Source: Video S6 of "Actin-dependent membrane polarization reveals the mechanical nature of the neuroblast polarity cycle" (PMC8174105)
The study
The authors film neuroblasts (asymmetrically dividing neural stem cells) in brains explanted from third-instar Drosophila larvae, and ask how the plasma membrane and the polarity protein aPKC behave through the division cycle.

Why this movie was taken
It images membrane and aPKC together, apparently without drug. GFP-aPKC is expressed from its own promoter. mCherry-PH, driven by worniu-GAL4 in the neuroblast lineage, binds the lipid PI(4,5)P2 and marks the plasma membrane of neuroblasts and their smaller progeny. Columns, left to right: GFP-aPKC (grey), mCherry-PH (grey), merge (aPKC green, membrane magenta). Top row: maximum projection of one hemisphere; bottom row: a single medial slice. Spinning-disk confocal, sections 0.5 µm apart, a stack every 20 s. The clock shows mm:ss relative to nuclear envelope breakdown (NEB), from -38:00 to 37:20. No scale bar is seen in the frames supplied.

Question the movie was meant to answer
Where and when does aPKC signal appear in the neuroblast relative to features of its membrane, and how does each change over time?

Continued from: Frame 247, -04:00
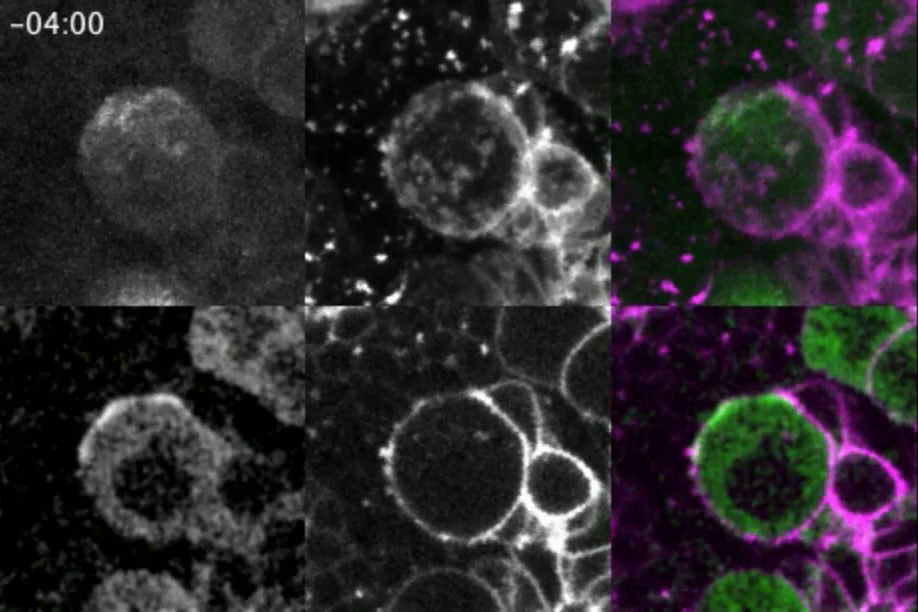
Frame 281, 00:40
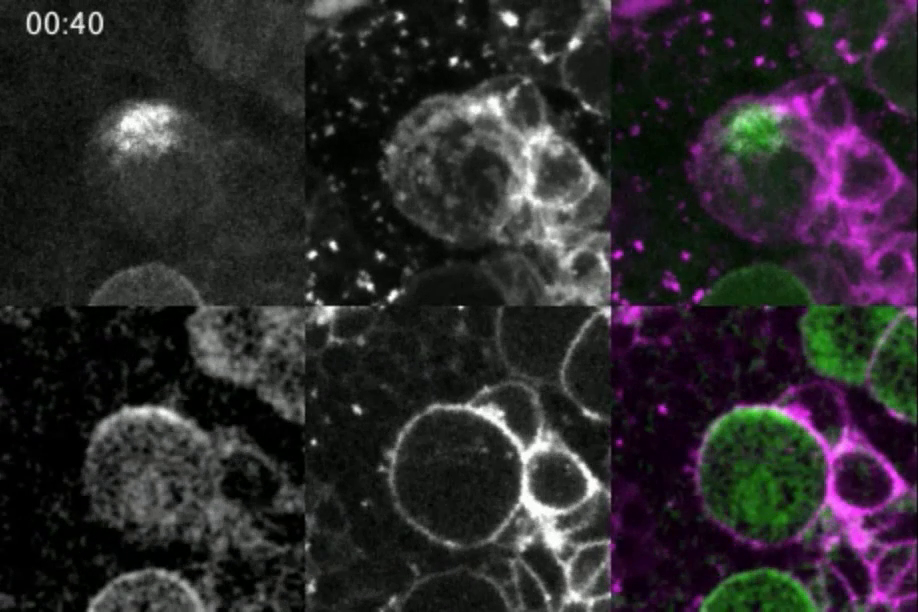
The central neuroblast gathers its apical aPKC into a tight cap as it passes through NEB, and gathers membrane to the same pole. aPKC patches spread over the apical hemisphere at -04:00 draw together slowly until about -01:40, then quickly, into one bright, compact cap by 00:40. Meanwhile the crescent's flank arm disappears from the medial slice and the surrounding surface dims, so existing aPKC is probably carried poleward by cortical actomyosin flow, though added recruitment could also brighten the cap. In other neuroblasts coalescence likewise starts about 90 seconds before NEB and needs F-actin [PMC6524966]. The nuclear void blurs by -00:40 and is filled at 00:00, placing rapid coalescence around NEB.

From about -03:00, PH in the projected apical half rises to nearly twice its -04:00 level by 00:40, while the basal half falls slightly. Surface patches lengthen into strands, some running into the cap, as expected if membrane is dragged with the cortex; apical aPKC patches lie on the brightest PH at this time. Membrane polarization therefore follows the first aPKC by several minutes but accompanies coalescence. PH still covers the rest of the cell, where aPKC is low. A corner on the flank away from the progeny appears near NEB and smooths by 00:40, perhaps from a brief cortical contraction. The cap sits roughly side-on to the visible progeny.

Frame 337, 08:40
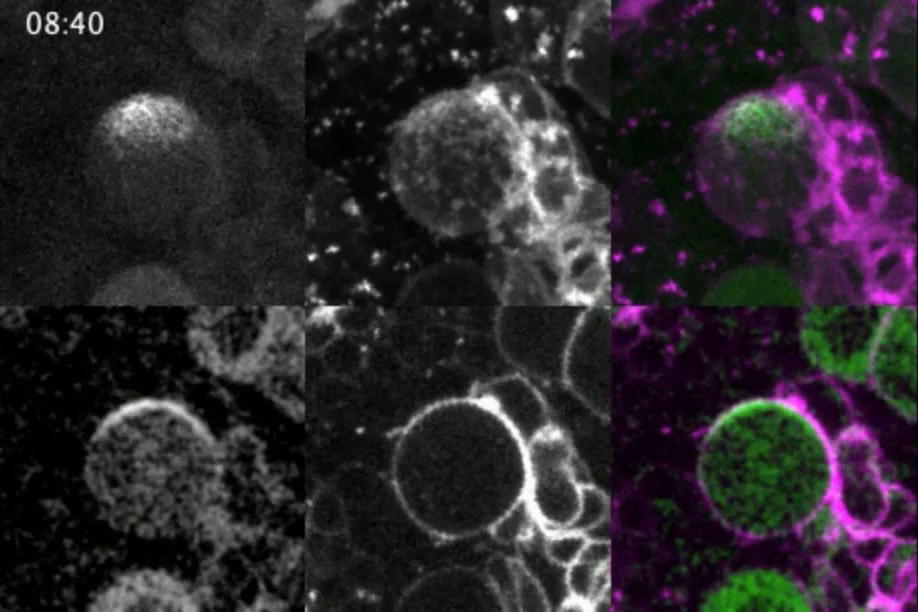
The central neuroblast holds its polarity through what is probably metaphase, with membrane and aPKC gathered at the same pole. aPKC stays tightly packed until about 03:20. From about 06:00 the cap broadens and becomes grainier and dimmer at its centre in projection, while the medial slice keeps a strong apical crescent reaching toward the progeny side. Reduced poleward flow or early basal spreading could do this. Without elongation or a furrow, anaphase is not evident.

The membrane follows the same course. Its long PH strands break into spots and finer speckles, but PH keeps accumulating apically, reaching about twice the basal level at 02:00–04:40, when the aPKC cap is also brightest. It then eases to about 1.7 times by 07:00–08:40 as the cap loosens. The strands are therefore transient while the apical membrane enrichment lasts. The cell remains nearly circular, consistent with sustained cortical tension.

Beside it, the round progeny cell elongates after 07:20 and is pinched at its middle by 08:40, the shape of a ganglion mother cell in anaphase, so its earlier rounding was probably mitotic. The neighbouring neuroblast shows a clearer aPKC-poor centre, probably a re-formed nucleus.

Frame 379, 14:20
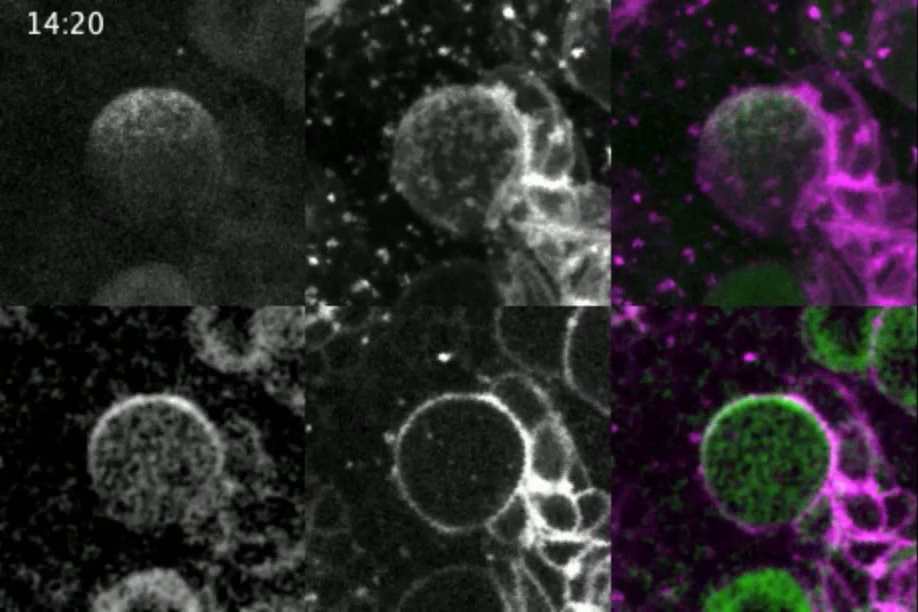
The central neuroblast keeps loosening its apical domain without yet starting to divide. Its aPKC cap spreads and dims progressively, becoming a grainy veil over the apical half in projection. In the medial slice the crescent stays as strong at the pole but reaches farther round both flanks, covering about half the circumference. Weakened poleward flow would let aPKC spread, and some may also leave the cortex facing the projection. The cell is still circular, with no furrow and no re-formed nucleus by 14:20. The neighbour dismantled its cap about nine minutes after NEB, so mitosis is probably slow here.

The membrane relaxes in step. Surface PH shifts from fine speckles to coarser spots, and its apical excess shrinks from about 1.7 times the basal level to about 1.3, but it has not dispersed: PH and aPKC both remain apically enriched at 14:20, and their finer patches still partly coincide.

Beside it, the pinched progeny cell completes cytokinesis. By 09:20–10:20 it is two stacked round cells separated by PH-marked membrane, probably the daughters of a ganglion mother cell. One then stretches along the neuroblast.

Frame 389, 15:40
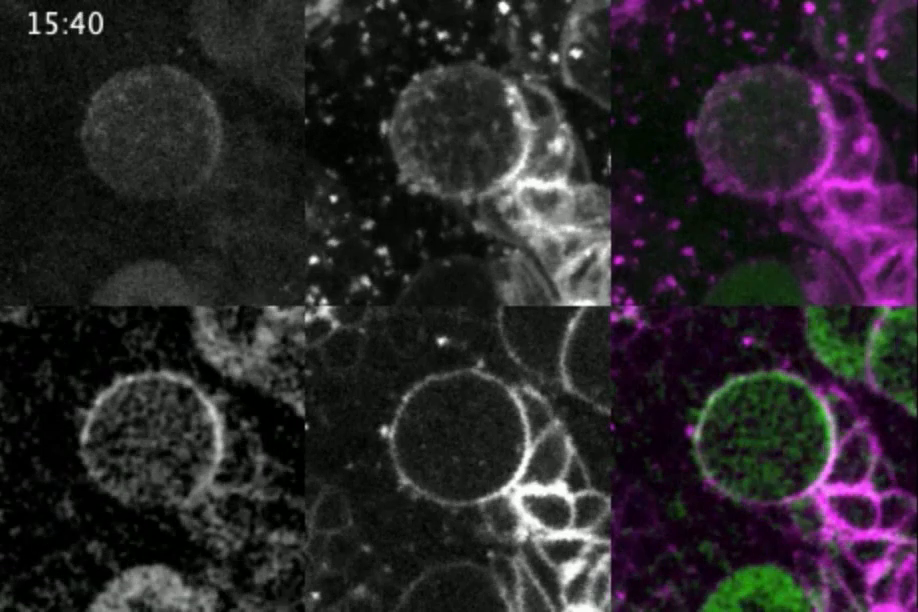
The central neuroblast abruptly loses polarity and lunges apically, probably because it enters anaphase and starts to divide with the furrow outside this slice. In projection, the aPKC veil over the apical half fades quickly between 14:40 and 15:20, leaving an almost even haze. In the medial slice, the apical crescent weakens while aPKC rises down both flanks, most strongly on the progeny side, so much of it spreads basally along the cortex. In other neuroblasts, the cap breaks up just after anaphase onset as cortical flow reverses toward the furrow [PMC6524966].

The membrane depolarizes in the same minute. The apical PH excess disappears by 15:00–15:20, and PH streaks on the surface line up along the apical–basal axis, as if drawn basally with the cortex.

The apical pole advances and the basal pole retracts, so the cell's centre shifts by nearly a fifth of its diameter; surrounding cells largely hold position. Its basal end tapers to a pale lobe at 14:40–15:00, then rounds by 15:20. Apical expansion with a basal constriction is typical of neuroblast anaphase, and a deep-lying daughter would leave this profile, but no furrow is seen and a push from neighbours remains possible. Small PH-marked bumps on the trailing flank may be retraction fibres. The adjoining progeny cell is drawn into a triangle.

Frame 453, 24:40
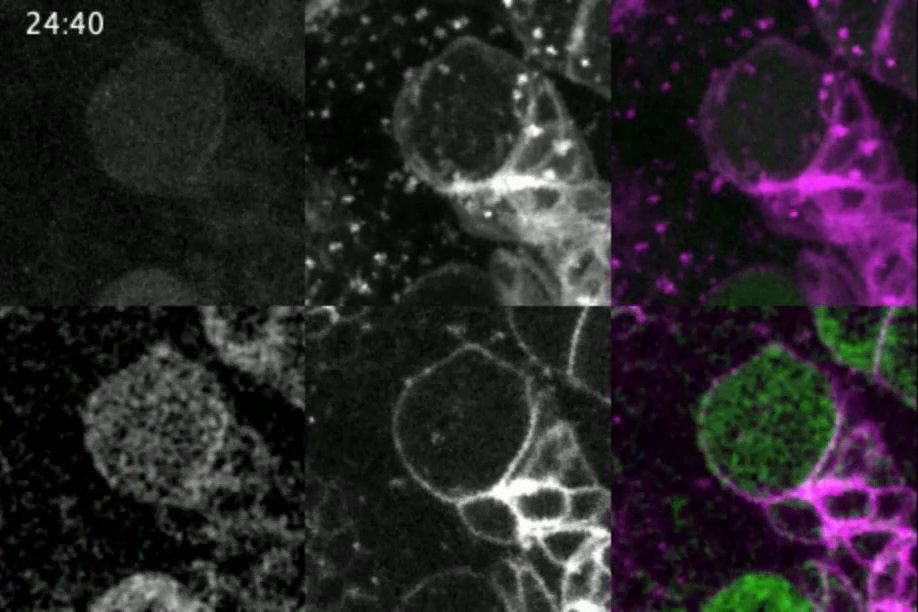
The central neuroblast spreads its aPKC around the whole cortex and then releases it, as expected after anaphase. In the medial slice, cortical aPKC reaches the basal side by about 18:00, where it is roughly three times its level before the cap broke up, and is brightest on the progeny-facing side. This spread took about three and a half minutes, close to the roughly four reported in other neuroblasts [PMC6524966]. The rim then thins, first on the apical side; a streak on the progeny-facing edge lasts until about 23:00, and by 24:40 aPKC is almost wholly cytoplasmic. PH and aPKC patches no longer coincide.

A small PH-outlined bump appears at the apical end by 18:40. By 20:20 it is a necked protrusion containing aPKC, and it then broadens and merges into a blunt cone by 24:40. This resembles a bleb, where membrane lifts off a weakened cortex, fills with cytoplasm and is drawn back in. aPKC is not concentrated there.

A small PH-outlined cell becomes clear against the base by about 22:00, in ground the neuroblast vacated, and PH brightens along that contact. It could be the new daughter moving into the slice or an older progeny cell returning. The unchanged neuroblast profile does not argue against division: a daughter a third as wide would remove only about 4% of the volume.

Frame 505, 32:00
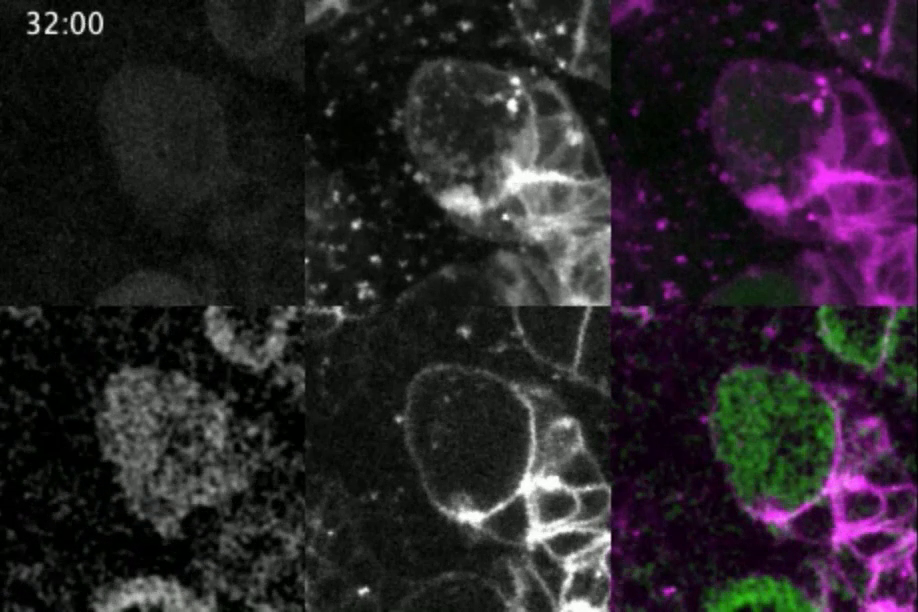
The central neuroblast is leaving its round mitotic shape without rebuilding polarity. Its apical cone flattens by about 26:00–27:00, supporting the bleb reading: the cortex probably re-formed beneath the membrane and drew it in. The cell then narrows and tapers basally, becoming egg-shaped by 32:00, much like its interphase form, as expected if mitotic cortical tension falls.

PH along the basal contact, already a bright band, builds from about 27:00 into a dense patch at the narrowing tip, visible in both slice and projection. It could be folded neuroblast membrane, or overlap with the small basal cell, as at a contact between a neuroblast and a new daughter. That cell is squeezed from a rounded profile into a wedge. A PH strand also appears on the surface near the upper progeny by 28:20 and persists, perhaps a fold or thin protrusion.

aPKC joins none of these structures. Its last faint progeny-side rim fades, leaving it cytoplasmic. An aPKC-poor area toward the progeny side appears from about 29:20 and recurs through 32:00, probably a re-forming nucleus, though its edge is still indistinct. This fits a cell that has finished mitosis.

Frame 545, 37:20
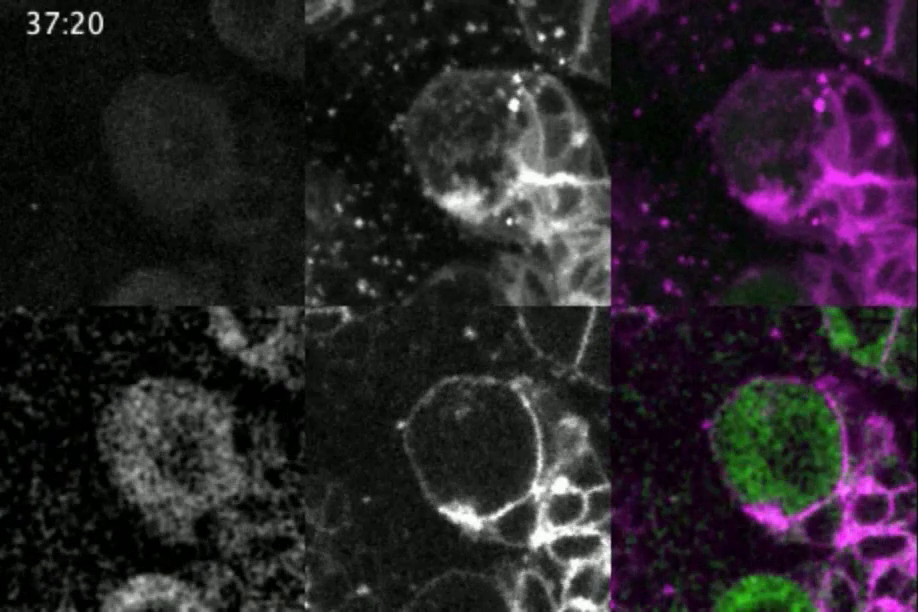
The central neuroblast returns to interphase organization with its nucleus visibly re-formed and no aPKC polarity. The dim area toward the progeny is a distinct, rounder aPKC-poor void by about 33:00 and persists to 37:20, as the nucleus rebuilds its envelope, grows or moves into the slice. aPKC fills the surrounding cytoplasm without a cap or rim, much as before mitosis. Only one void is visible, as expected if one set of chromosomes left with a daughter, though one slice cannot exclude a second nucleus. Division with the furrow out of view remains the likelier outcome, but cytokinesis was not seen.

The cell broadens slightly and loses some of its egg-shaped taper, so relaxation from mitosis is not a simple elongation. The basal PH patch persists and extends along the outer basal edge, while surface PH forms short, changing streaks in projection. This is probably folded or overlapping membrane. Neither structure recruits aPKC, and the fine PH and aPKC patterns no longer coincide, so membrane patterning again continues without polarity.

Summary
A neuroblast recruits aPKC from the cytoplasm to its apical cortex for mitosis, gathers it and membrane to one pole, then disperses both together. From other work, the cap excludes fate determinants, and cortical actomyosin flows apically until anaphase, then reverses [PMC8641948]. From -38:00 to about -13:00, the central cell kept aPKC cytoplasmic while its PH-marked surface and outline changed repeatedly. A thin, patchy aPKC arc formed around -10:00 and broadened by -04:00 as the cell rounded. Patches coalesced quickly after -01:40 into a tight cap by 00:40, as PH accumulated over the same pole. Both were strongest at about 02:00–04:40 and eased slowly until 14:20. Between 14:40 and 15:20 both lost their apical bias, the cell moved apically and its base tapered: probably anaphase, with the furrow out of the slice. aPKC spread round the whole cortex by about 18:00 and faded by 24:40, apart from a last faint rim. An apical bleb-like protrusion rose and subsided between 18:40 and 27:00, and a nucleus was clear by 33:00. A neighbour also polarized before its own NEB, at about -27:20, and dismantled its cap about nine minutes after it.

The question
Largely, for this cell. aPKC appears apically about ten minutes before NEB, first as a thin arc, then as patches over the apical hemisphere (-09:20, -04:00). These patches lie preferentially on PH-rich patches and strands of the apical half, whereas basal PH patches carry much less aPKC. PH as a whole is not yet apical then. From about -03:00 it gathers apically while aPKC coalesces, reaching about twice the basal level at 02:00–04:40, when the cap is brightest. Both remain apical until 14:20 and disperse together by about 15:20, after which their fine patterns no longer coincide. Under the neighbour's cap PH also fell as the cap was dismantled. Membrane features without aPKC occur throughout interphase (-38:00 to -13:00) and after mitosis (37:20), so they are not sufficient for recruitment. Shared cortical transport fits the timing, but the movie does not image actin and cannot show that membrane features position or retain aPKC.

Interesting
1. aPKC became asymmetric several minutes before bulk membrane did, yet its patches already lay on PH-rich spots. Recruitment may favour existing apical membrane features, which flow then gathers; alternatively, folds raise both signals by stacking membrane. Confidence is moderate. Tests: compare PH with a second membrane marker, track patches in 3D, and block actin before and after the first patches.

2. A bleb-like protrusion grew from the former cap region at 18:40, soon after the cap dispersed, and subsided by about 27:00. Cortex weakened by basal flow could let membrane detach there. I am fairly confident in the shape change, less in the mechanism. Tests: image F-actin and myosin II alongside PH, and alter contractility locally by laser ablation.

3. The central cell took about 14 minutes from NEB to lose its cap, against about nine in its neighbour, and its furrow was never seen. It probably divided out of plane after a slow mitosis, perhaps from phototoxicity; failed cytokinesis is not excluded. Confidence is moderate. Tests: segment the full stack, count nuclei with a histone marker, and reduce the light dose.

